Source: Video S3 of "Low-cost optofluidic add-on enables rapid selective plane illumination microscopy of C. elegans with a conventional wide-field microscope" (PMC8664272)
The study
The authors built a PDMS chip with a built-in cylindrical lens that makes a 488 nm light sheet across a microchannel, for use on an ordinary inverted wide-field microscope (20x/0.35 NA). Living, non-immobilized gravid adult C. elegans are pumped through the stationary sheet.

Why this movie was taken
To test fast imaging of worm cross-sections. If Video S3, the strain is BZ555, with GFP in dopaminergic neurons (dat-1p::GFP); if Video S2, it is NW1229, with GFP in all neurons. Brightness reports GFP. Successive images are different cross-sections along the body, not one place over time. Flow was about 450 µm/s; fast imaging used up to 300 frames per second and a region of about 100 x 100 µm. The file opens with title text; a printed label such as "Head" names the body region. No clock or scale bar is visible in the two frames checked, and playback speed is not stated.

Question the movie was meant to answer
What GFP-labelled structures, if any, can be distinguished in cross-sections of a worm moving through the light sheet?

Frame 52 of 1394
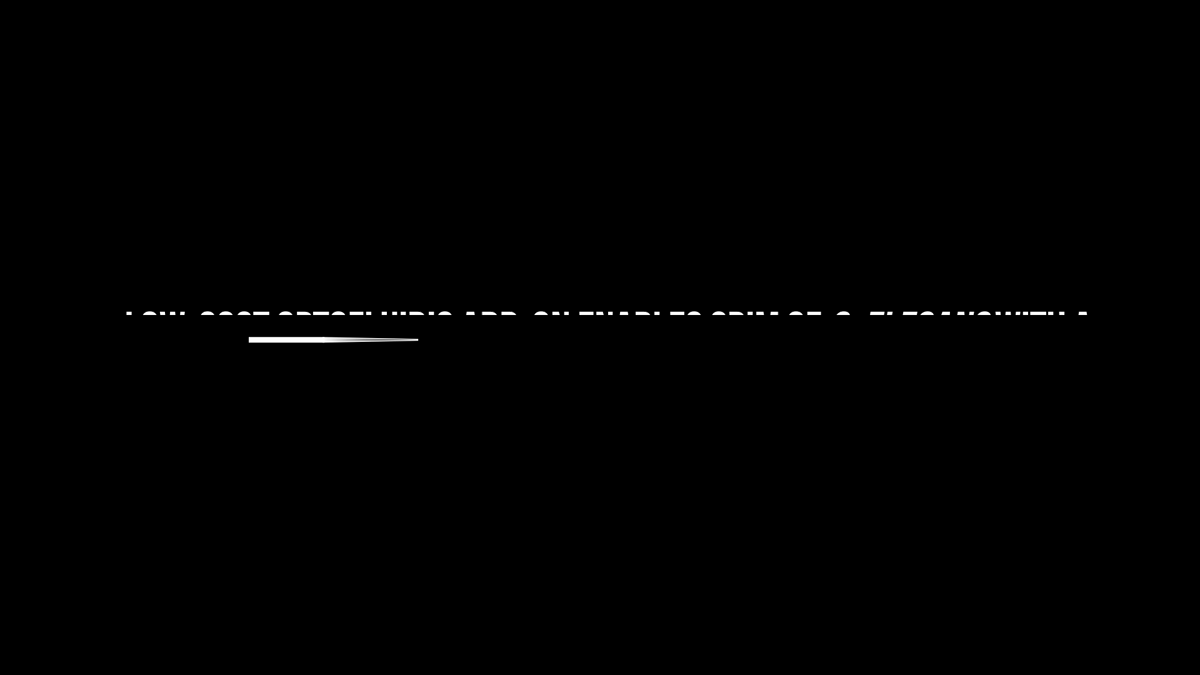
The system is a living gravid adult *C. elegans*, a tube-shaped animal about 1 mm long, with a body wall of cuticle, epidermis and muscle around the pharynx, intestine and egg-filled gonad. If this is strain BZ555, the promoter of *dat-1*, the dopamine reuptake transporter, drives GFP in the hermaphrodite's eight dopaminergic neurons. From other work, four CEP and two ADE neurons lie in the head, and two PDE neurons in the posterior body. They sense mechanical cues such as bacterial food and release dopamine that slows locomotion. If it is NW1229, all neurons carry GFP, so the nerve ring, ganglia and nerve cords should label too.

As flow carries the worm through the sheet, each image should cut a new cross-section, about 1.5 µm further along at 450 µm/s and 300 frames per second. Changes in brightness will therefore mainly map anatomy along the body, not neuronal activity. The test is whether somata and neurites stand apart from out-of-focus light and the autofluorescent granules of the intestine.

No worm is present yet: this frame holds only partly revealed title lettering and a tapered graphic bar. It gives no evidence about GFP expression, the strain or the animal's condition, and the dark field is not a measured background.

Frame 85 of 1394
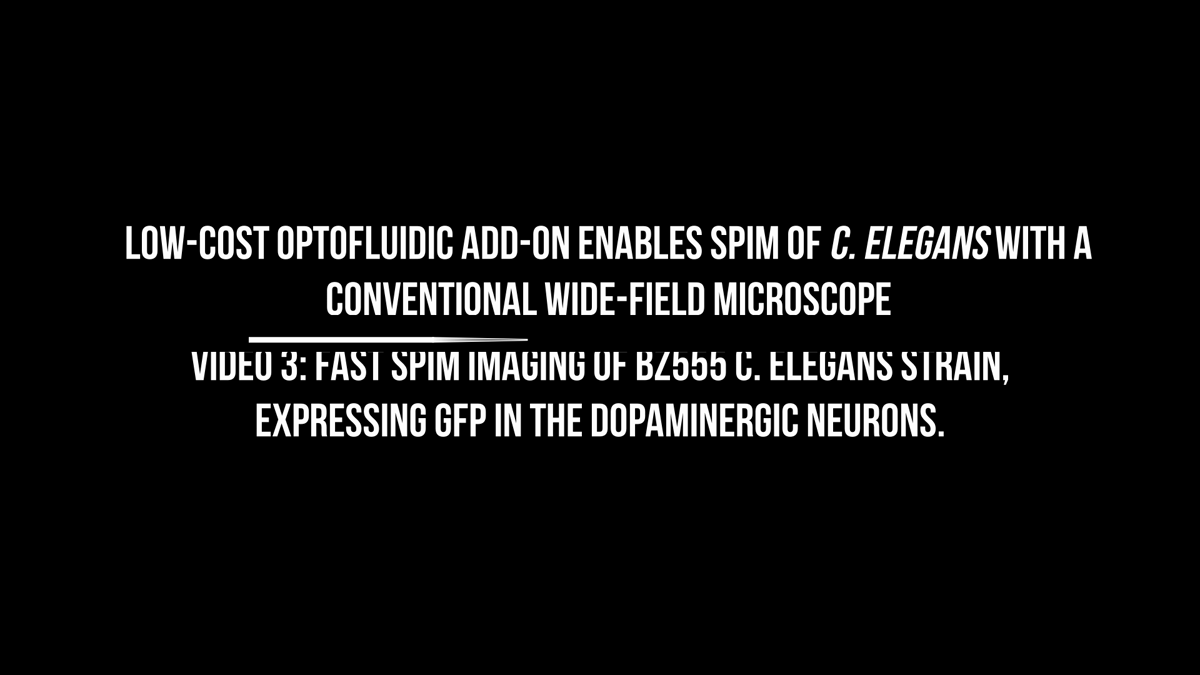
The title now names BZ555 with GFP in dopaminergic neurons, which settles the strain question: this is Video 3, and the pan-neuronal NW1229 alternative can be dropped. The expected pattern is therefore sparse, with the *dat-1* promoter active in only eight neurons, so most of the nerve ring's neurites and the motor neurons of the nerve cord should stay dark.

From known anatomy, a head cross-section ahead of the nerve ring should cut the four CEP dendrites end-on, as small spots around the pharynx. Sections further back should meet the larger CEP and ADE somata, and curved axon segments where they enter the ring. Much of the midbody should lack dopaminergic somata. Any bright signal there could be a PDE process in the ventral cord or, if broad and granular, probably intestinal autofluorescence.

No worm has entered yet, so the movie still shows nothing about whether these structures can be resolved.

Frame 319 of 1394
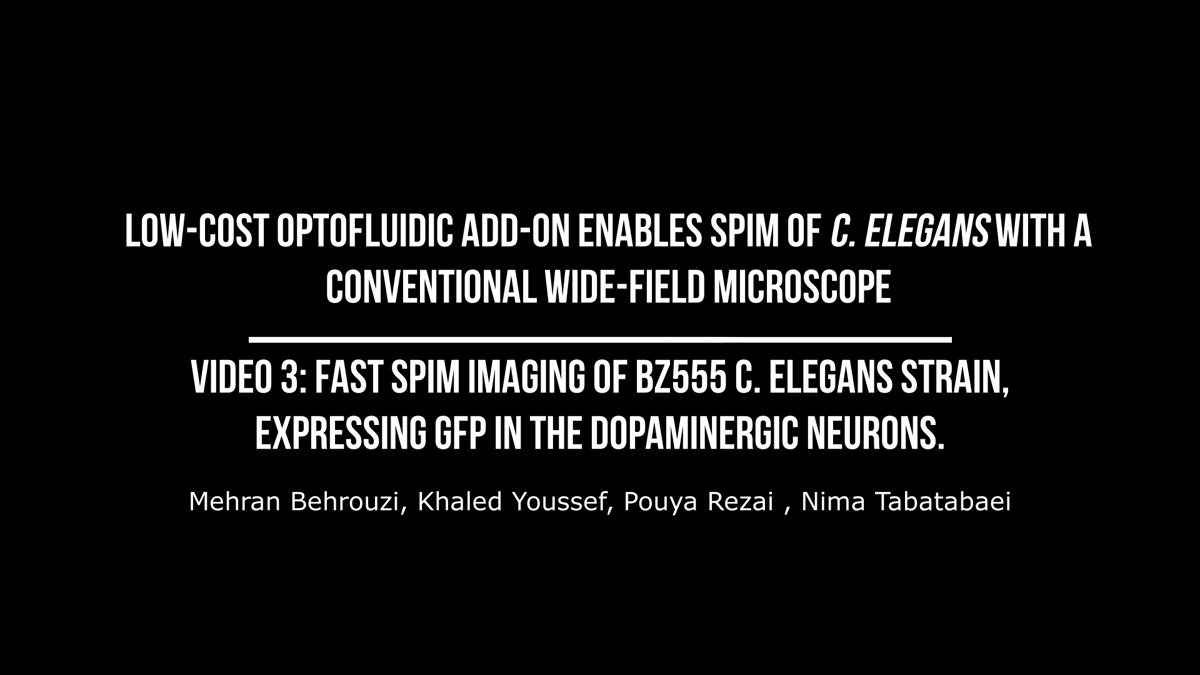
The worm has not yet entered the light sheet: the title has only finished appearing and the authors' names have been added, so nothing about BZ555 physiology or dopaminergic anatomy changed on screen.

One expectation can be added before the animal arrives. As a promoter fusion, *dat-1p::GFP* should yield soluble GFP that fills the cytoplasm, so signal in a section should follow the volume of labelled cytoplasm it cuts. A soma several micrometres wide should stay bright over a few successive sections, while a submicrometre neurite cut end-on should give only a faint spot, probably close to what a 20x/0.35 NA objective can detect. GFP is made and lost over hours, so it will not report dopamine release or neuronal firing during the few seconds of transit.

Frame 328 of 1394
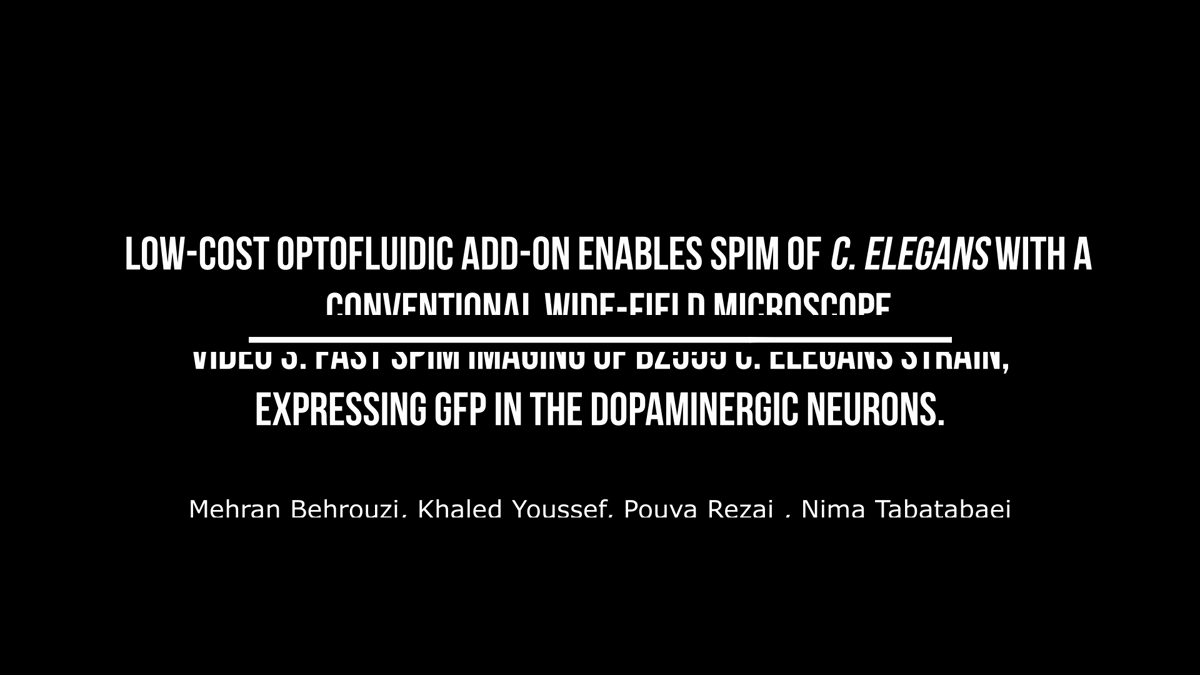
The worm is still outside the light sheet. Over this interval the title card only begins to retract, so the movie adds no evidence about BZ555 neurons or how well they can be resolved.

Two expectations can be set before the animal enters. A gravid adult carries eggs that, from other work, are usually laid before their neurons differentiate. Midbody embryos should therefore lack *dat-1p::GFP*, and a rounded glow there would more likely be autofluorescence or scattered light than embryonic dopaminergic cells.

The animal is also awake, and *C. elegans* is known to avoid intense blue light through the photoreceptor protein LITE-1. A body about 1 mm long should cross at 450 µm/s in roughly two seconds, so light-evoked bending could begin during transit. Muscle contraction of that kind, like drift in the flow, would probably shift or tilt the labelled neurites between sections without any change in GFP expression.

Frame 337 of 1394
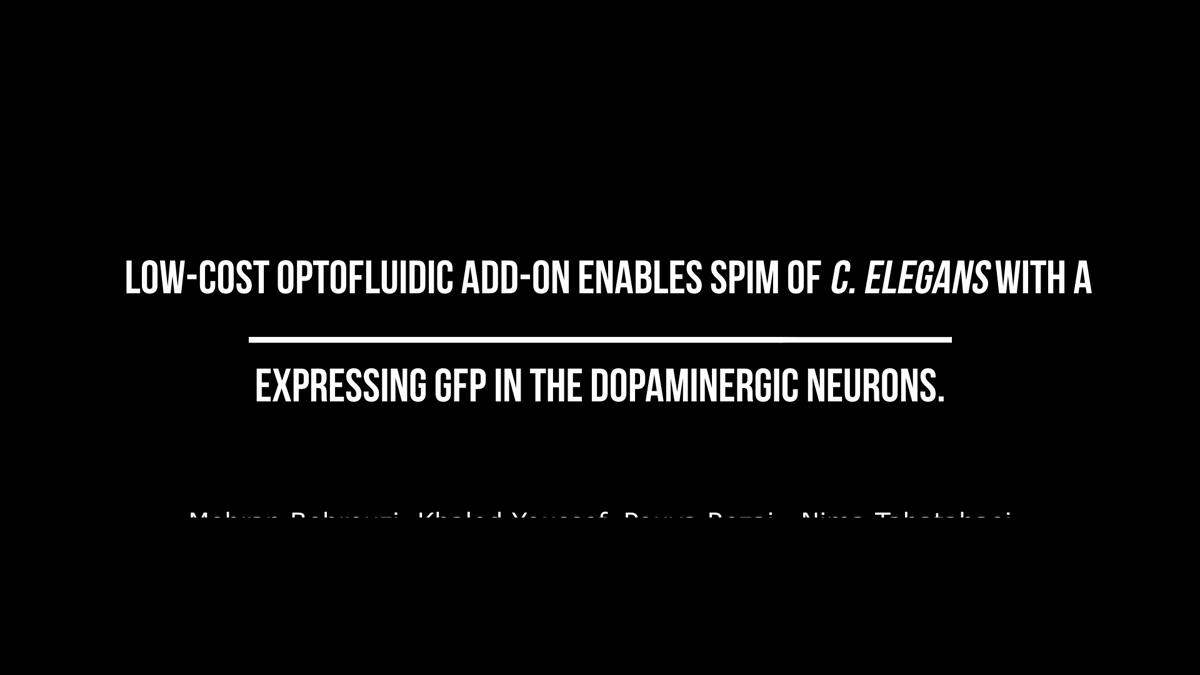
The worm is still outside the light sheet. Only the title card continues to retract, so this interval adds no evidence about BZ555 neurons, GFP expression or the animal's condition.

Bilateral symmetry offers one further test for when sections appear. From known anatomy, all eight dopaminergic neurons form left-right pairs, with the CEPs as a dorsal and a ventral pair and the ADEs and PDEs as one pair each. Labelled somata should therefore tend to appear as matched spots on either side of the body midline, at about the same level along the worm, whereas intestinal granules should be more irregular. The match could fail if the worm is tilted in the channel, since the sheet would then reach one member of a pair before the other, or if intervening tissue scatters light from the deeper side.

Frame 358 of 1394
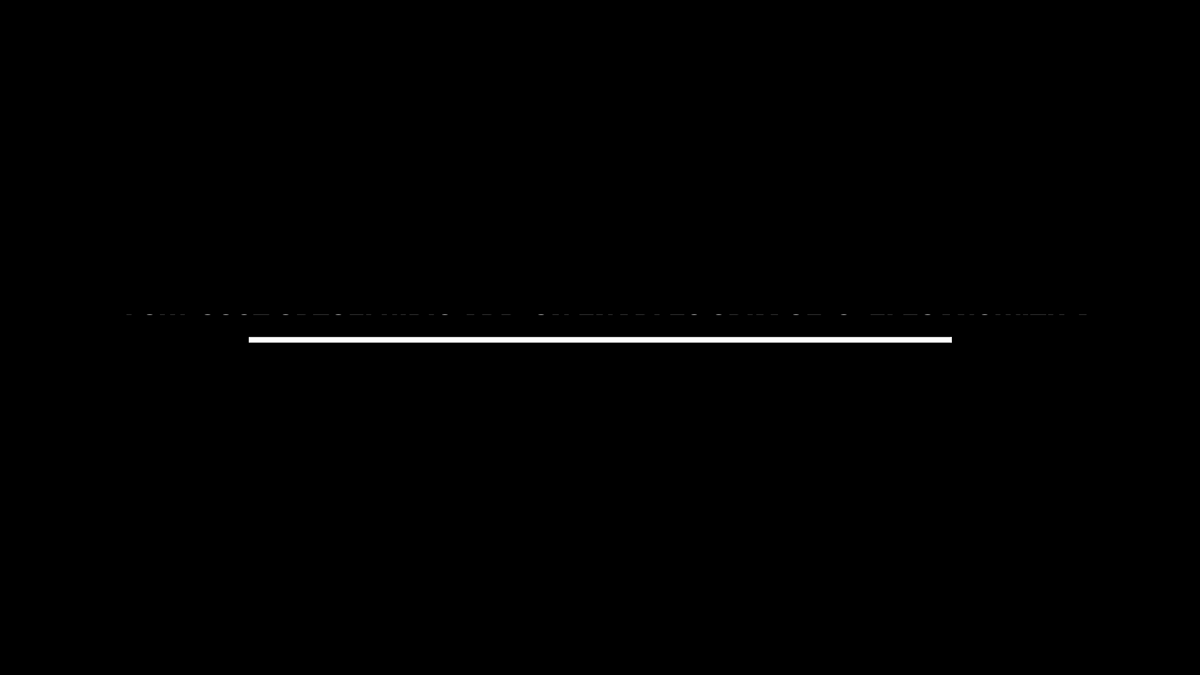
The worm is still outside the light sheet. The title card has almost fully closed and no tissue has appeared, so this interval says nothing new about the dopaminergic neurons, their GFP level or the animal's condition.

The order of sections will offer one more check once the animal arrives. From known anatomy, a worm entering head first should show small CEP dendrite profiles around the pharynx, then nerve-ring axons and CEP somata, then the ADE somata near the back of the pharynx, and only much later the PDE pair. A worm entering tail first should give the reverse. Signal that follows this sequence would support neuronal labelling, while signal that begins behind the pharynx and continues along the trunk would more likely come from the intestine.

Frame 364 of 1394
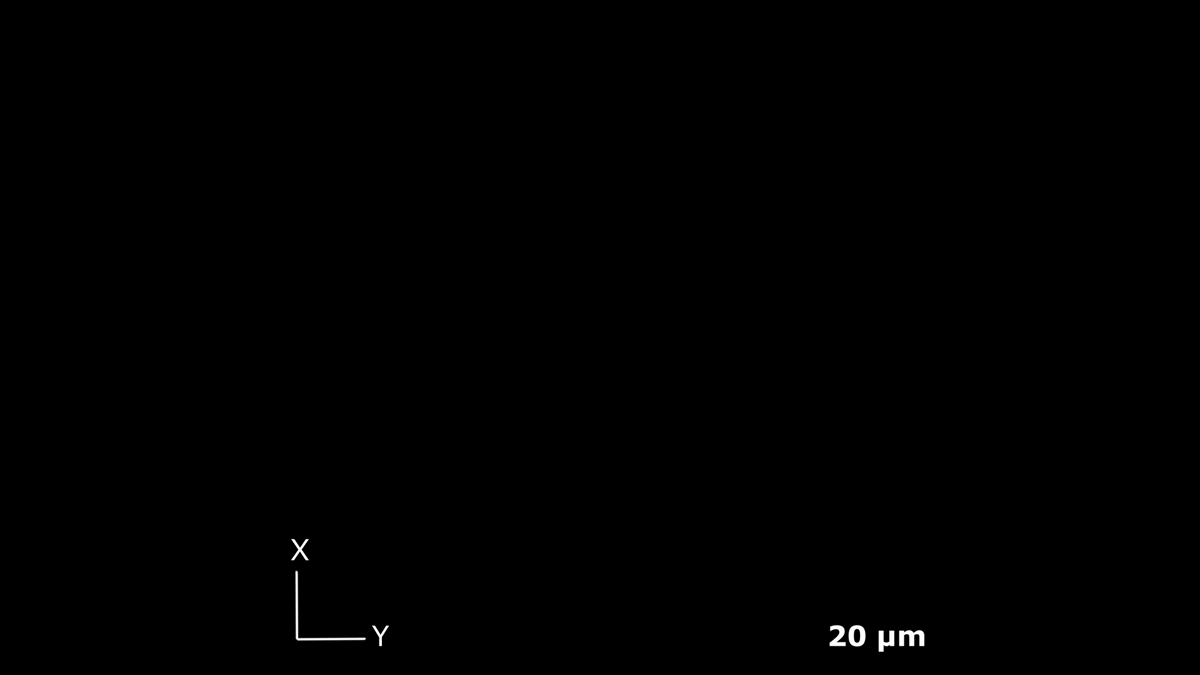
The worm is still not visible in the light sheet. The title has given way to X-Y axes and a 20 µm label, but the field holds no tissue, *dat-1p::GFP* signal or autofluorescence even when strongly brightened. This could be a blank canvas or a background-subtracted image, so it cannot tell us how dark the empty channel really was, or that any neuron lacks GFP.

The axes presumably mark the cross-sectional plane, with the body travelling along the unmarked third axis. The size label will help identify structures, although no bar is visible beside it yet. From known anatomy, dopaminergic somata are only a few micrometres wide, the pharyngeal bulbs are roughly 20-30 µm across, and a gravid midbody is several tens of micrometres wide. A compact spot well under 20 µm would therefore fit a soma, while a glow as wide as a pharyngeal bulb would more likely be scattered light, out-of-focus GFP or autofluorescence.

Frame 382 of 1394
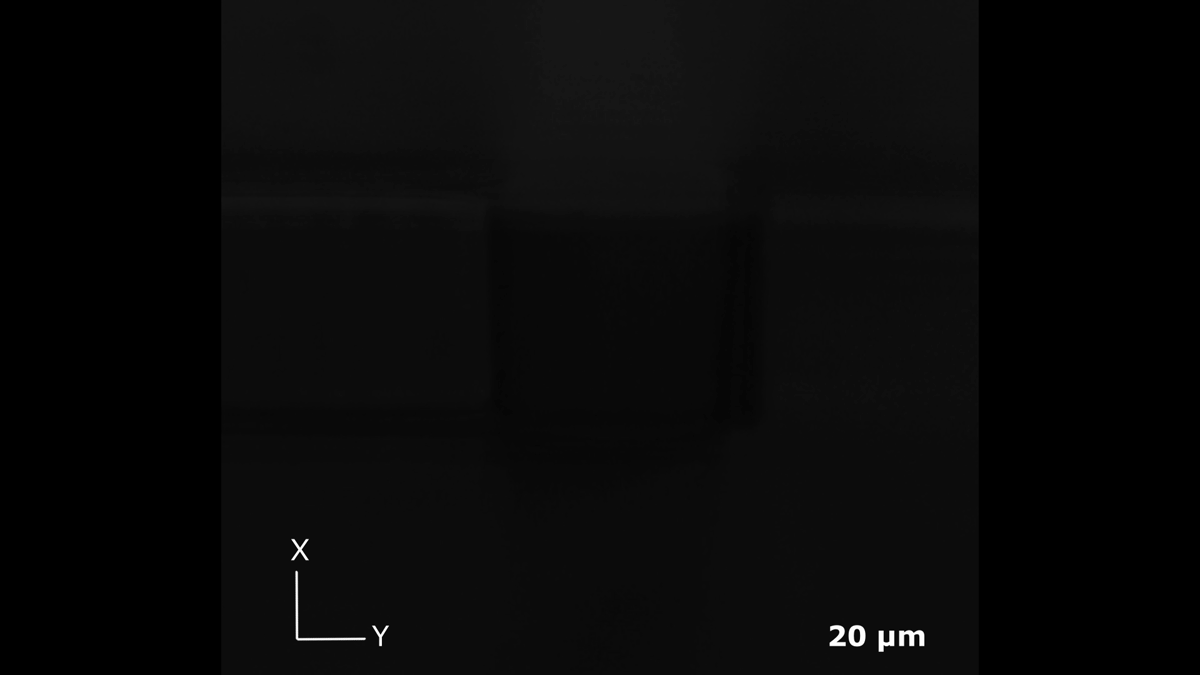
The worm is still outside the light sheet. The frames now show what is probably the empty microchannel in cross-section, a square, darker lumen between brighter walls. Its straight sides and fixed position do not fit a rounded, moving worm section, and I see no compact *dat-1p::GFP* spot inside it. The whole field brightens together, walls included, so this is a fade-in of the picture rather than GFP switching on. The blank field at frame 364 was therefore only the start of that fade.

The glow outside the lumen is presumably scattered or background light from the chip. A dark lumen should help faint dendrite profiles stand out, at least until the body adds its own scatter and autofluorescence. If the field is about 100 µm across, the lumen is only some 30 µm wide, narrower than a typical gravid midbody. The body wall would then be squeezed and probably held close to the channel walls, limiting tilt and sideways bending, but this scale is uncertain.

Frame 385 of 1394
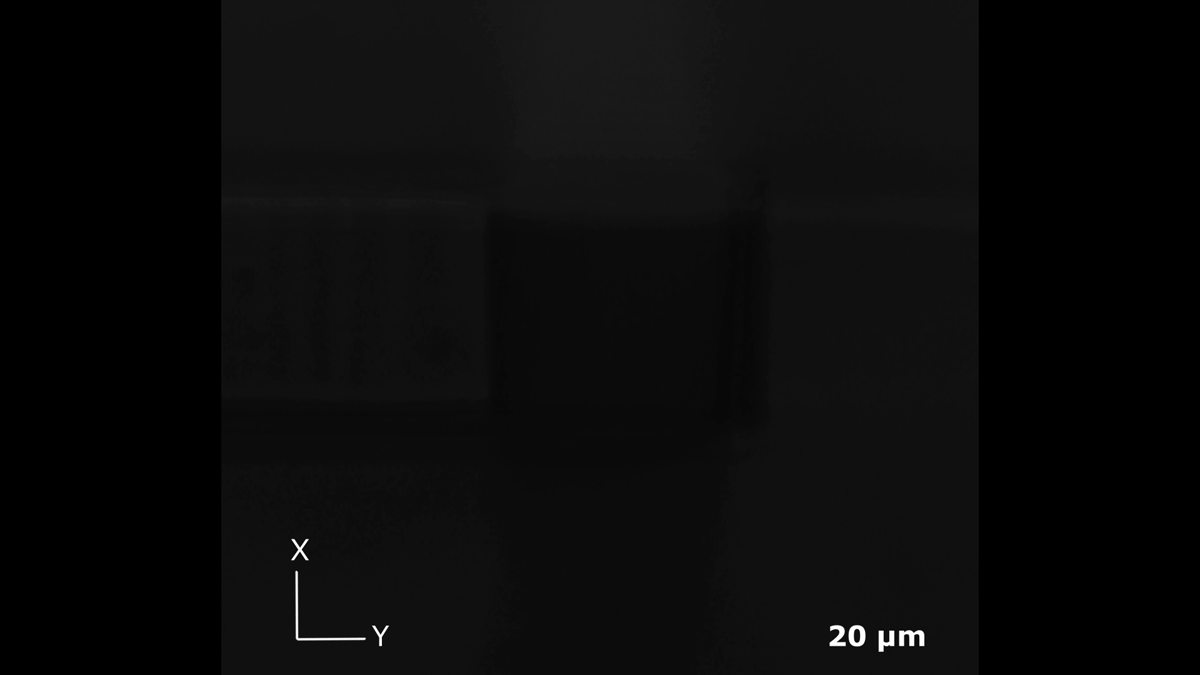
The worm is still outside the light sheet. The probable lumen remains dark and straight-sided, with no rounded body outline and no compact *dat-1p::GFP* spot. The surrounding chip brightens slightly as the picture keeps fading in, so this is not GFP switching on or tissue arriving. Brightness during the fade cannot serve as a baseline for later neuronal signal.

One expectation can be added about entry. From known anatomy, the nose is much narrower than the gravid midbody, so a worm arriving head first should at first fill only part of the lumen. The CEP dendrites end in the sensory organs at the nose tip, so they could in principle label the earliest sections, though their thin endings may be too faint to detect. A tapering tail should also leave space around it, but without dopaminergic somata near its tip, so a narrow outline alone would not identify the head.

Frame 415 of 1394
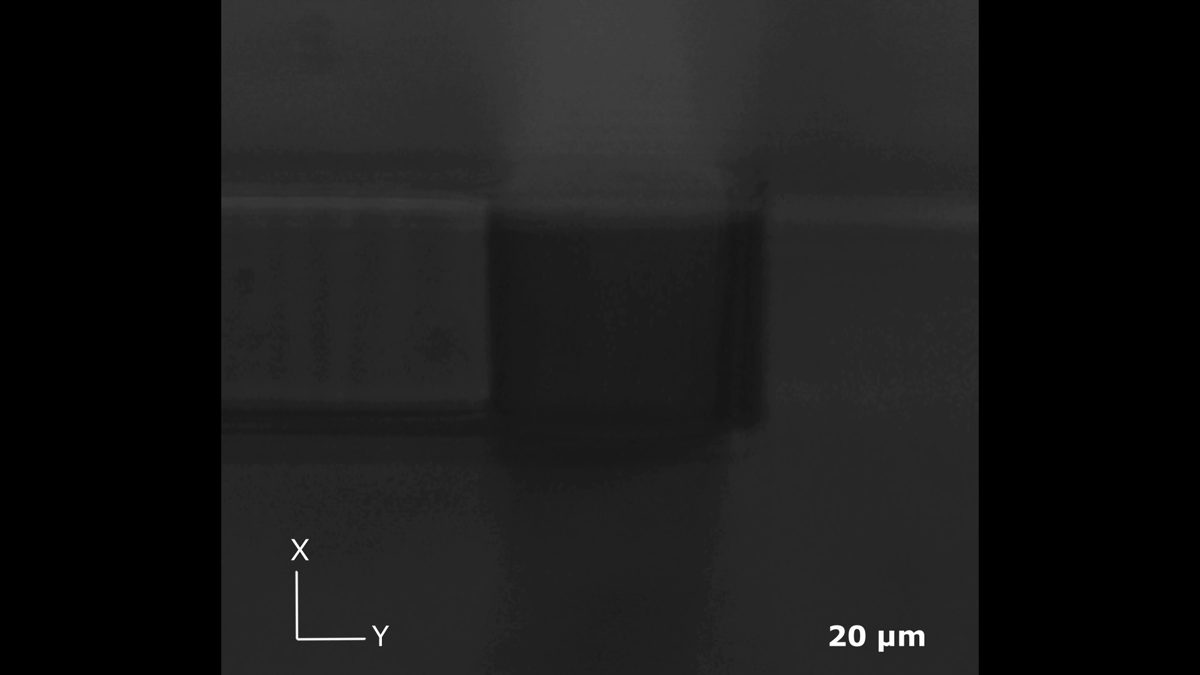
The worm is still outside the light sheet: the probable lumen keeps its straight walls and holds no rounded body outline, tissue texture or compact *dat-1p::GFP* spot. Chip and lumen brighten together, steadily and without any structure moving, so this is still the fade-in rather than neuronal GFP or an approaching head.

The lumen is now visibly dim rather than black, probably because of stray light or weak fluorescence from the medium, chip or out-of-focus planes. This matters most for the CEP dendrites, since thin processes hold so little GFP that even a modest background could hide them, while the larger CEP, ADE and PDE somata should stand out more easily. The chip glow directly beside the lumen is brighter than the lumen itself, so a signal should be credited to a neuron only if it lies inside a body outline and moves or disappears as successive sections pass.

